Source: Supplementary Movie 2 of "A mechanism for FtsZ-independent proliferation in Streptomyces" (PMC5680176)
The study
The authors deleted ftsZ, the gene for the central bacterial cell division protein, in the filamentous, branching bacterium Streptomyces venezuelae, and use time-lapse microscopy to compare mutant and wild-type cells.

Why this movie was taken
It is part of the basic description of the mutant. The movie legend does not state the strain; the text cites this movie for the ΔftsZ mutant. Mutant material was mechanically broken into fragments by pipetting, incubated in liquid medium for about one hour, then loaded into a CellASIC ONIX microfluidic chamber, with TSB medium flowing at about 32 °C. The medium contains 50 µM NADA, a fluorescent D-amino acid that labels newly made peptidoglycan (cell wall), shown in greyscale (brighter means more label). Single panel, one frame every 5 min, 126 frames (about 10 h if all are kept). No clock or scale bar is visible in the frames supplied. The regularly spaced dark round spots are not identified by the paper.

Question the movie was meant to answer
What happens to the cell material over time, and how is the wall label distributed along and across the cells, including whether any cross-walls can be seen?

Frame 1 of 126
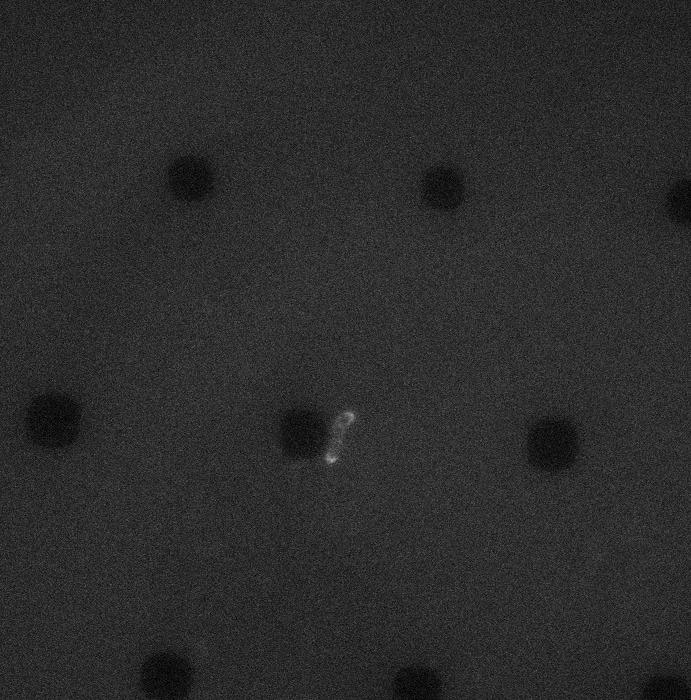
A single short fragment of hypha, presumably the ΔftsZ mutant, lies in the chamber with labelled wall along both flanks and at its ends. Streptomyces normally grows as branching tubes: the DivIVA-based polarisome directs new peptidoglycan to hyphal tips, and new tips arise as side branches. FtsZ rings separately guide inward wall growth, making occasional cross-walls in vegetative hyphae and closely spaced septa when aerial hyphae become spores. Without FtsZ no peptidoglycan cross-walls should form, but the mycelium need not be one open tube: in S. coelicolor ftsZ mutants, membranes without detectable wall still cross the hyphae, and sheared pieces stay viable (PMC4990651). NADA would not show such membranes. With no spores to start from, the authors sheared the mycelium; each piece must keep or regain a sealed envelope, then extend an existing tip or build a new one.

NADA is built into peptidoglycan by transpeptidases, so its signal reports wall synthesis or remodelling. Here the fragment's outline is faintly labelled around a darker interior, with stronger signal at both ends, the lower one a compact spot. This suggests a wall-synthesising fragment, but a bright end could be a growing tip or a broken end being repaired; one frame cannot separate these, or show that the fragment is viable. No clear cross-wall bridges the interior, though the fragment is short and the signal weak. The movie will test whether it regrows, and where label gathers.

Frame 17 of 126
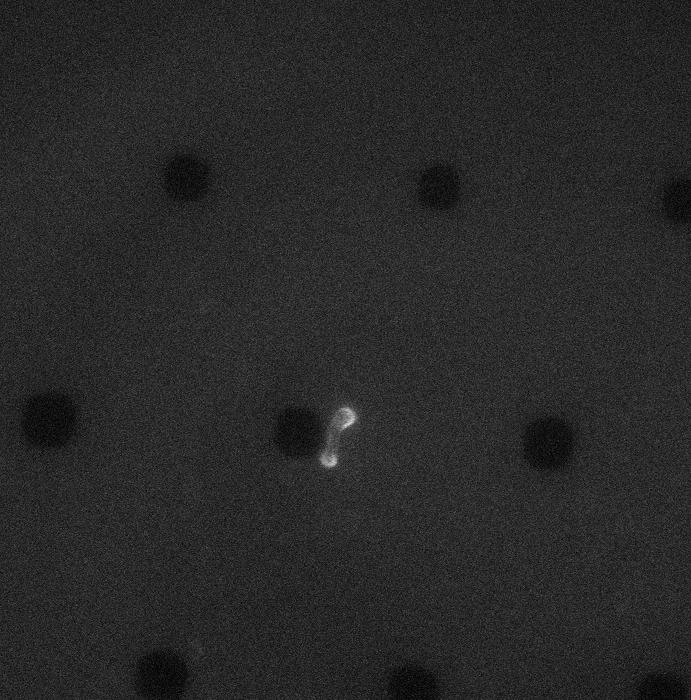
The fragment is alive and putting wall-building effort into its two ends, but over about 80 minutes it has widened there more than it has lengthened. NADA signal rises gradually at both ends, and the upper end swells into a rounded bulb whose outline is labelled around a darker interior; the lower end also becomes a brighter, rounder cap. The shaft between them stays narrow and weakly labelled.

This fits a piece that has sealed and is inserting new peptidoglycan over a broad area of each end, with turgor pushing the new wall outward. Probably no compact DivIVA-directed growth zone is yet concentrating synthesis into a narrow tube, though DivIVA is not imaged here. Wall repair, or label exchanged into existing wall, could add to the brightness, but exchange alone would not explain the swelling. No labelled line clearly crosses the shaft, so there is still no evidence of a cross-wall.

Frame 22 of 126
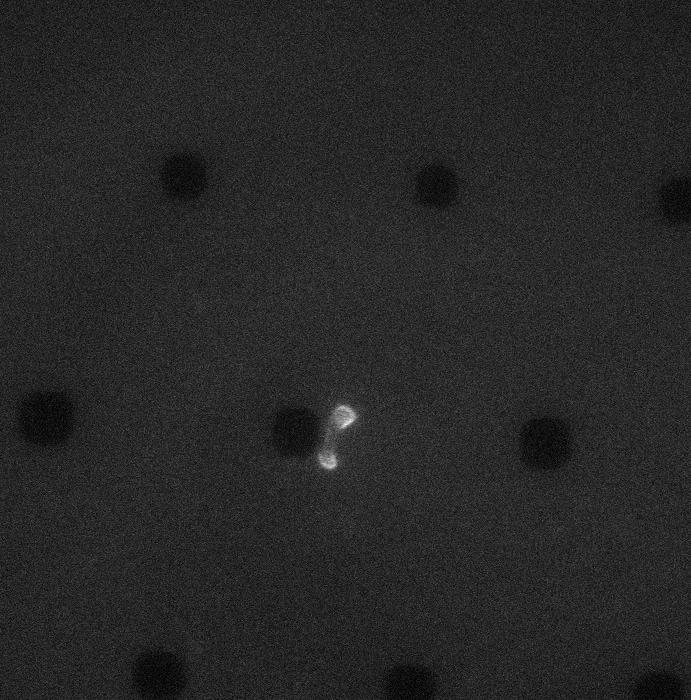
The fragment keeps building wall at its two ends and has still not sent out a hypha. Over these 25 minutes both ends widen by a further sixth or so, faster than in the previous 80 minutes, while the whole fragment lengthens by only about 5%; the shaft stays narrow and weakly labelled. The upper bulb also brightens and loses its even roundness, bulging slightly on the side away from the shaft.

Synthesis therefore seems to be picking up before it is focused into a tube. The bulge could mean that wall synthesis is becoming uneven around the bulb, as expected if a new polarity site were forming there. In other Streptomyces work, DivIVA clusters are present at such sites before a branch emerges (PMC3297577). A slight turn of the bulb could look the same, so a new tip is only a guess until a tube extends. NADA signal now partly fills the bulb's outline, probably from wall above and below the focal plane; it forms no distinct line that would indicate a cross-wall.

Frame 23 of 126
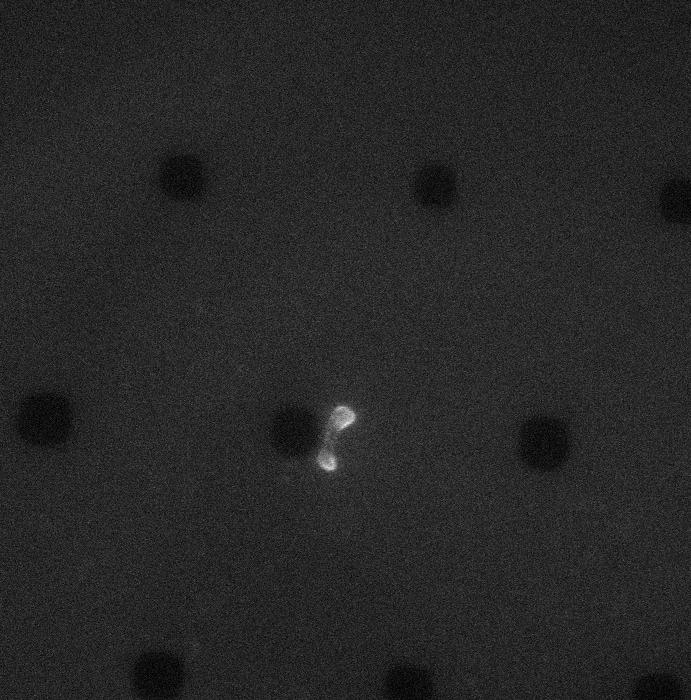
The fragment does not visibly change its growth over these five minutes: both swollen ends keep their NADA-labelled wall, neither sends out a tube, and the shaft between them stays narrow and weakly labelled. The outward bulge on the upper bulb is still there, no sharper or blunter than noise between two frames allows, and label is not gathering into a spot at its crest. The guess that a polarity site is forming there is therefore neither strengthened nor weakened; five minutes is too short to tell.

The strongest label still follows the curved outer wall of each end, as expected if peptidoglycan synthesis remains spread over the caps instead of focused at a tip. Patchy signal inside the bulbs probably comes from wall above and below focus, and no distinct line crosses the fragment as a cross-wall would.

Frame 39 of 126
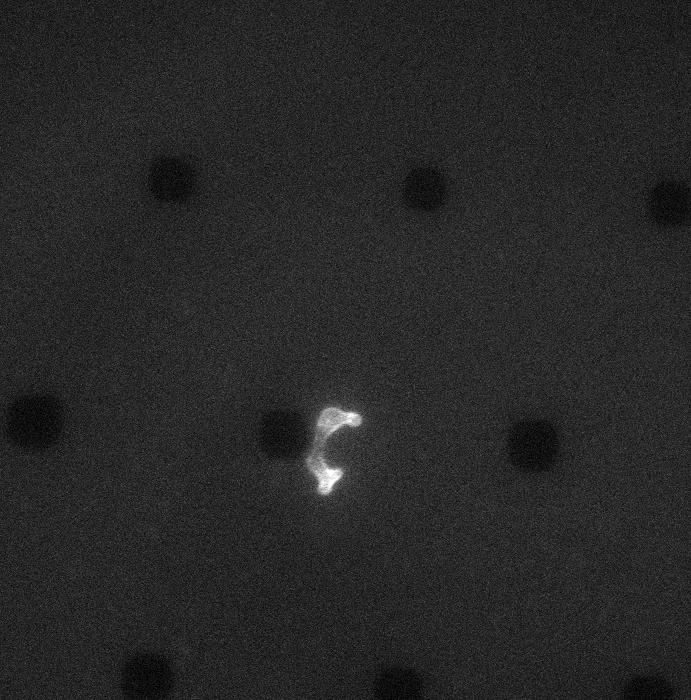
The fragment has changed from swelling to polarised outgrowth, now driven from both ends. Over about 80 minutes the upper bulb first draws out to a point on its outer side, then extends a short tube roughly at right angles to the shaft, with strong NADA signal at its slightly knobbed tip. The lower end lengthens first, then forks into two brightly labelled lobes. The body of the upper bulb enlarges little, so new wall is probably now concentrated at these outgrowths.

This supports the earlier guess that a polarity site was forming in the upper bulb. Probably DivIVA has gathered there and recruited wall synthesis; in other Streptomyces work, part of a tip's DivIVA can split off to seed a branch, which could explain the fork. Neither lower lobe is yet a proper tube.

The shaft has also gained some label, from slower insertion or exchange. No clear cross-wall separates it from the new growth; bright patches in the lobes could be overlapping curved walls.

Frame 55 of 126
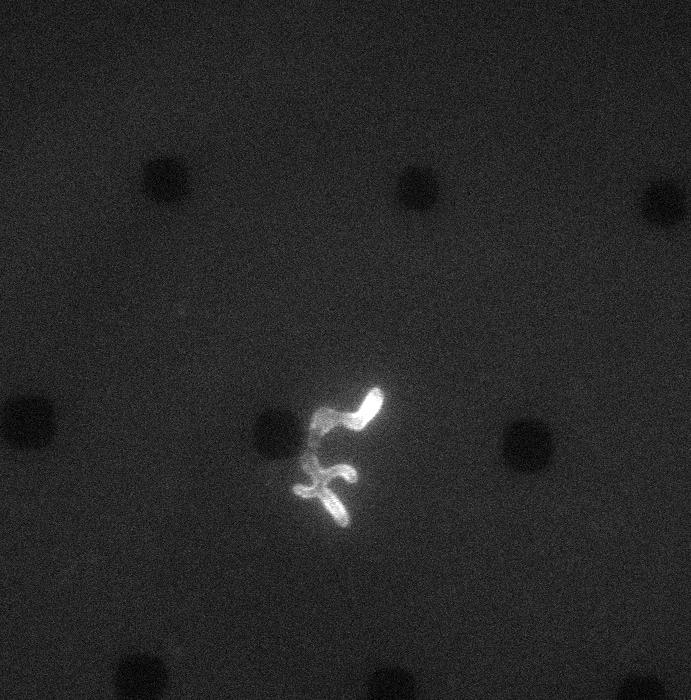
The fragment is now regenerating a branched mycelium: four arms extend from its two ends, and the old shaft adds no visible length. The lower end's bottom lobe splits again early in these 80 minutes. One daughter becomes the longest lower arm and the other stays a stub, while the earlier side lobe becomes a curved tube. The upper tube first grows straight, then widens and turns sharply, probably because its growth zone shifted to one side of the tip.

Repeated splitting near one end fits several polarity sites sharing the growth machinery, with unequal lengths suggesting unequal shares; DivIVA remains unseen.

NADA is brightest throughout the newest arms, as expected if all their wall was made in label, so brightness records accumulated synthesis as well as current tip growth. The shaft has dimmed, perhaps through wall turnover, bleaching or loss of activity there. Mottled signal in the arms resolves into no clear cross-wall, so this branching is proceeding without visible septation.

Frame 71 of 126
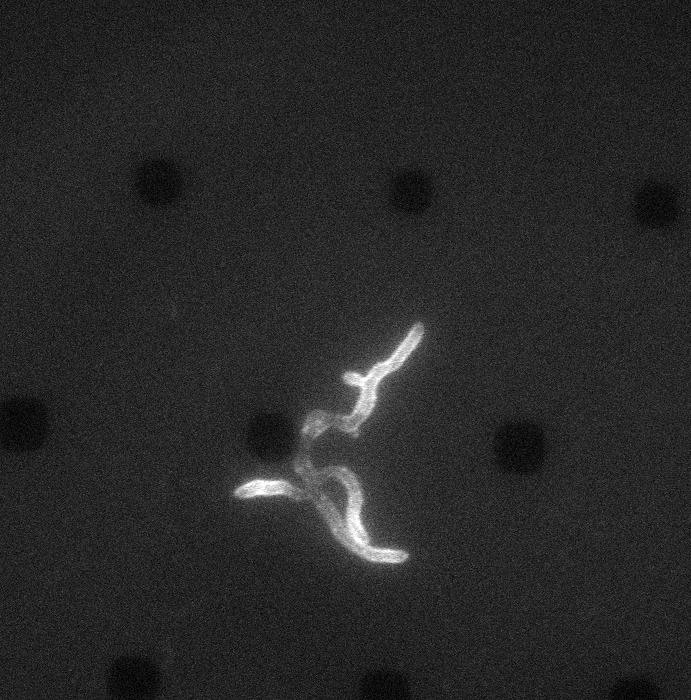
The fragment is now elongating at all four arms, and the upper arm adds a true side branch. A small bump appears on its flank behind the advancing tip about two-thirds of the way through these 80 minutes, then grows into a short knob. Probably a DivIVA cluster left behind there has matured into a second growth zone. The new hypha beyond it is narrower and straighter than the swollen base, suggesting a more focused growth zone.

The lower stub was delayed, not arrested: it starts slowly and then lengthens into a bright arm. The curved arm reaches its longer neighbour and runs against it, with no sign of fusion.

NADA now outlines two side walls around a darker interior, with older regions dimmer. The upper arm's extreme tip is dimmer than the wall just behind it, so label may keep entering after wall leaves the apex, perhaps by exchange. No clear cross-wall spans the arms, including at the new branch's base.

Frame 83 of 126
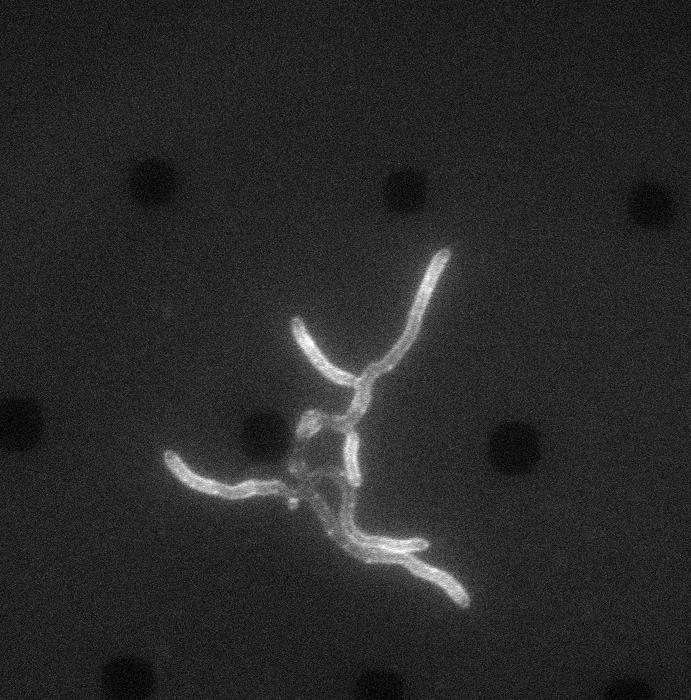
The mycelium is multiplying its growth sites while existing tips keep elongating. The upper side branch grows from a knob into a long curved hypha, and both main lower arms and the formerly delayed stub extend at broadly similar rates. Within the first 20 minutes a bud rounds up at the upper arm's sharp bend, then lengthens into a tube that reaches the older curved arm, with no sign of fusion. The bend is where growth earlier changed direction, so a remnant of the old polarity site probably stayed there and reactivated. Near the end, another small bud appears at the stub arm's base, so even old hypha can initiate growth.

Walls that were bright an hour ago have dimmed, including much of the curved arm. NADA therefore reports recent synthesis more than the accumulated synthesis I suggested earlier; turnover, label removal or bleaching could explain the loss. Several extreme tips remain dimmer than the wall behind, still consistent with delayed labelling. No clear cross-wall appears, though the first bud's narrow neck is hard to resolve.

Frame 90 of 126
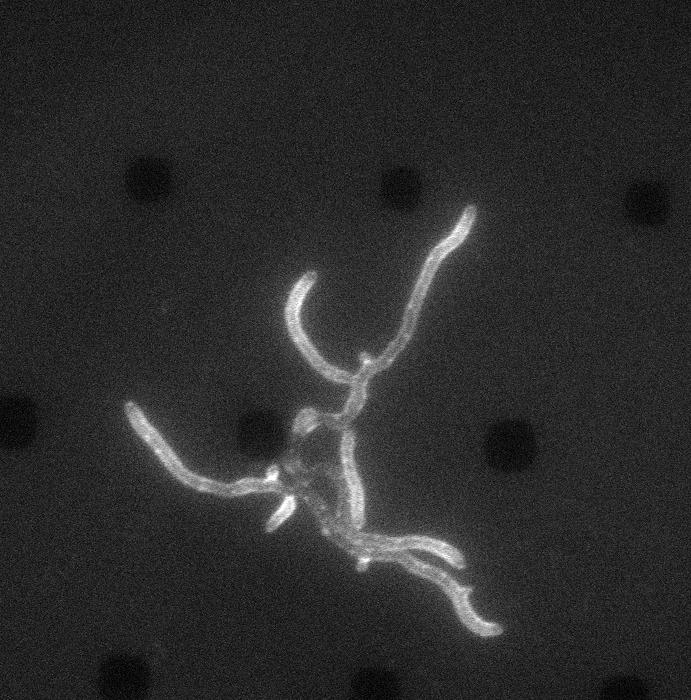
The mycelium is now adding growth sites faster than before, while its established tips keep extending. The bud at the base of the formerly delayed stub arm lengthens steadily into a short, strongly labelled tube. In about the last 15 minutes, small bumps emerge on the opposite flank of that arm, near the upper arm's fork, beneath the lower fork and behind the longest lower arm's tip. That tip also bends, so its polarity site may have shifted or split.

Most of these sites lie on older, dimmer wall near bends and forks, supporting the idea that polarity remnants stay there and reactivate, probably as DivIVA clusters. Their near-simultaneous appearance suggests that enough biomass has built up to supply more tips, although chance is possible. The brightest buds contrast with their dim parent walls, as expected for local wall synthesis.

Each early bud can become a hypha without FtsZ. No clear cross-wall is visible, but the narrow bud necks remain unresolved.

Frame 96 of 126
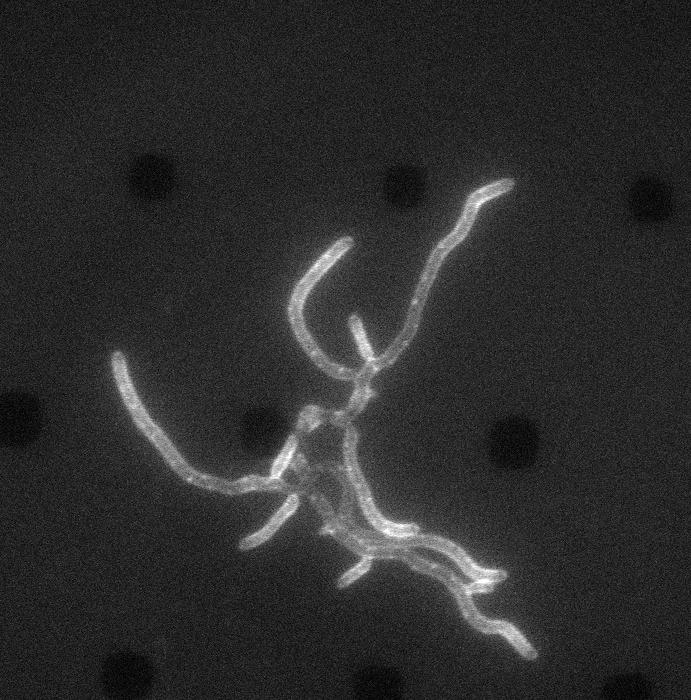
All four small bumps from the last interval have become hyphae, so they were genuine new growth sites, and the older tips have kept extending alongside them. After 30 minutes each bump is a short, strongly labelled tube on a dimmer parent wall. Some of these young tubes elongate nearly as fast as established tips, suggesting that new polarity sites soon recruit a working wall-synthesis machinery. Two fresh bumps appear, on the stem below the upper fork and on the old lower arm, continuing the initiation on older wall.

The inner arm meets a lower arm, turns and grows along it, probably deflected by contact. Another lower arm meets the young branch of its longer neighbour and also keeps extending; neither shows fusion. The upper arm kinks without an obstacle, so its growth zone probably shifts. The longest lower arm straightens while the bump left at its bend grows into one of the new tubes. That fits an unequal split of its polarity site, one part moving on with the tip and a remnant maturing behind it, as seen for DivIVA in S. coelicolor (PMC3297577).

Small bright NADA foci on older walls could be incipient branch sites, but none forms a clear cross-wall.

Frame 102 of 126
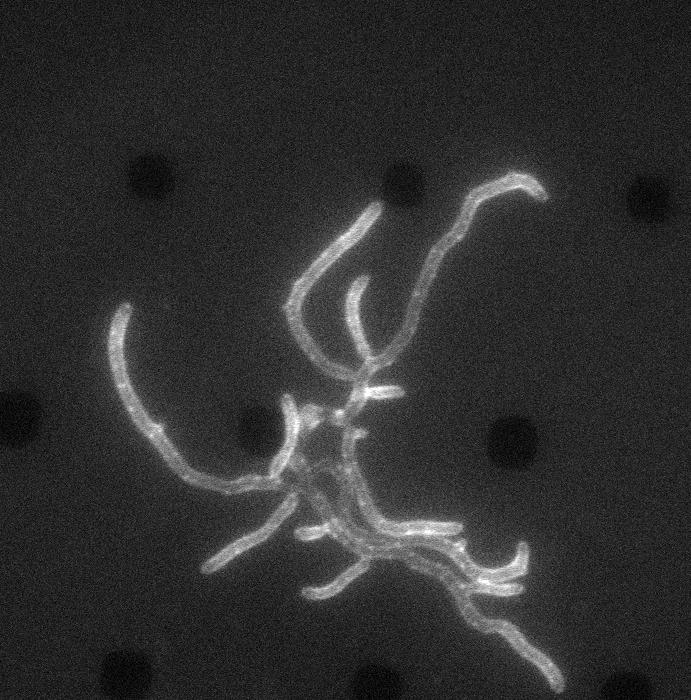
The mycelium is growing by adding tips, not by speeding up those it has. Over these 30 minutes established tips and most young branches extend by broadly similar lengths, so total growth rises with tip number, as expected if each polarity site builds wall at its own limited rate. Both bumps from the last interval become short, strongly NADA-labelled tubes.

In the second half, further buds appear: near the inner arm's base, on a lower arm's flank, midway along the long outlying hypha and, faintly, at the curved upper branch's bend. The outlying bud shows that initiation is not confined to the old core; probably DivIVA left behind by a passing tip seeded it. Most earlier foci have not visibly become buds, weakening my suggestion that they mark branch sites.

The upper arm and one lower arm turn sharply without branching, consistent with shifting growth zones. A compact patch near the old upper bulb brightens, but it could be a bud or overlapping wall; no clear cross-wall is resolved.

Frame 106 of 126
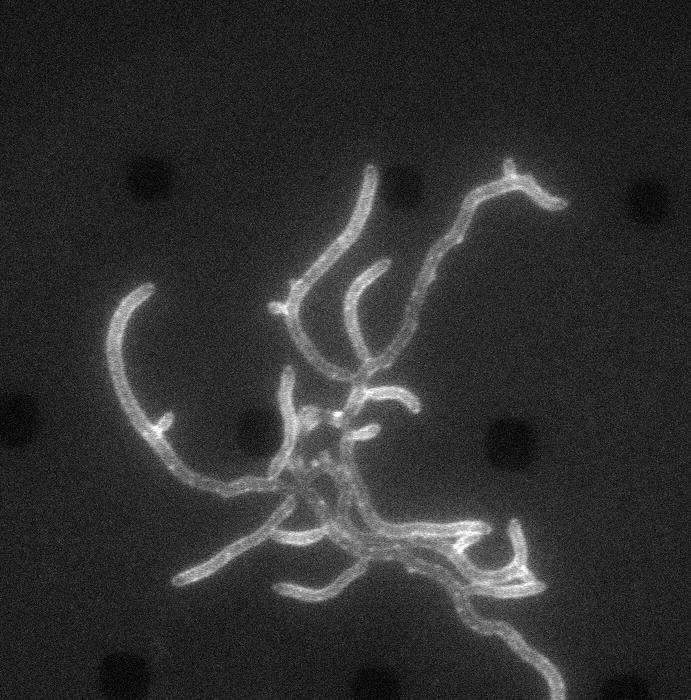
Polarity sites left at sharp bends are now making branches. The upper arm, which I described as turning without branching, buds on the outer side of its turn about ten minutes into this interval, and the bud becomes a short peg. Growth therefore probably shifted because a new growth zone took over beside the old one, leaving DivIVA behind that reactivated within roughly half an hour. This arm's leading tip advances less than several others, perhaps because the two sites share machinery, or because it grows out of the focal plane. The sharply turned lower arm may also be budding at its bend, though a neighbour overlaps it there.

All four earlier buds lengthen into short tubes, even the faint one on the curved upper branch. One young lower branch grows up to a neighbouring arm, with no sign of fusion.

Small NADA-labelled knobs appear in the old core, while the intense spot near the old upper bulb brightens without extending, so its identity remains uncertain. Still no clear labelled cross-wall spans a hypha.

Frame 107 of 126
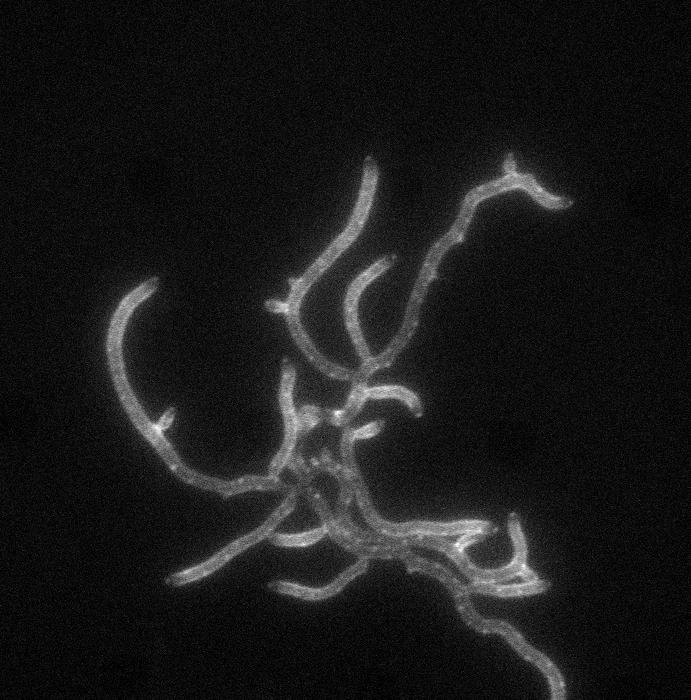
The mycelium appears to have lost its supply of free NADA while its tips keep growing. The surrounding medium darkens abruptly, and the round dark spots disappear with it, as expected if they were chamber posts displacing fluorescent medium. The labelled hyphae remain clear and their side walls keep their brightness above the medium, so this was probably a switch to label-free medium, although the background does not mention one.

Growing hyphae now end in distinctly dim caps, extending up to about half a hyphal width beyond the bright wall, including on the young pegs. Apices were already dim from delayed labelling, and the darker medium makes this easier to see, but on two isolated tips the wall of the last ten minutes also carries roughly a quarter less signal than wall of the same age did five minutes earlier. Fresh peptidoglycan is therefore probably being added there with little label, while NADA already in the side walls stays in place. That supports tip extension. If growth continues, the dim caps should lengthen.

The intense spot near the old bulb keeps its brightness above its surroundings and does not extend, giving no support to its being a bud. Even against the darker background, no clear cross-wall spans a hypha.

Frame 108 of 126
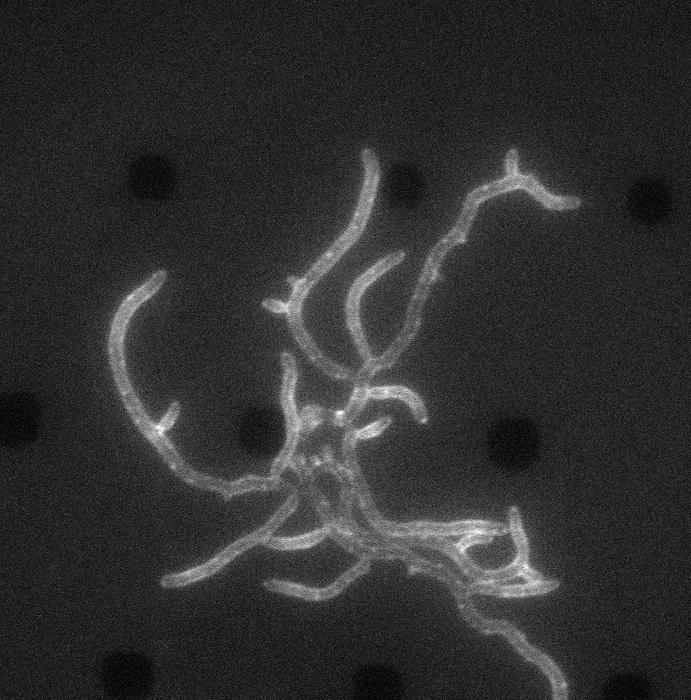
The mycelium has its free NADA back: the medium brightens again and the dark posts reappear, supporting the idea that they displace fluorescent medium. My suggested switch to label-free medium was therefore at most a brief interruption, probably a lapse in flow or supply.

Growth did not pause. Most visible tips, old and young, advance by roughly half a hyphal width in five minutes, about the length of the earlier dim caps, which fits wall made during one interval without label. On two isolated tips that wall has gained more than half its earlier signal again, though the apex has moved on and it is still dimmer than the wall behind. NADA therefore seems to enter wall after it has left the extreme tip, as the delayed tip labelling hinted; transpeptidases could be exchanging it into laid-down wall, or the wall could still be thickening. Older wall is about a sixth dimmer than before the lapse, perhaps from label lost without replacement, though a small focus change could add to this.

The intense spot near the old bulb persists without extending, and no cross-wall is evident.

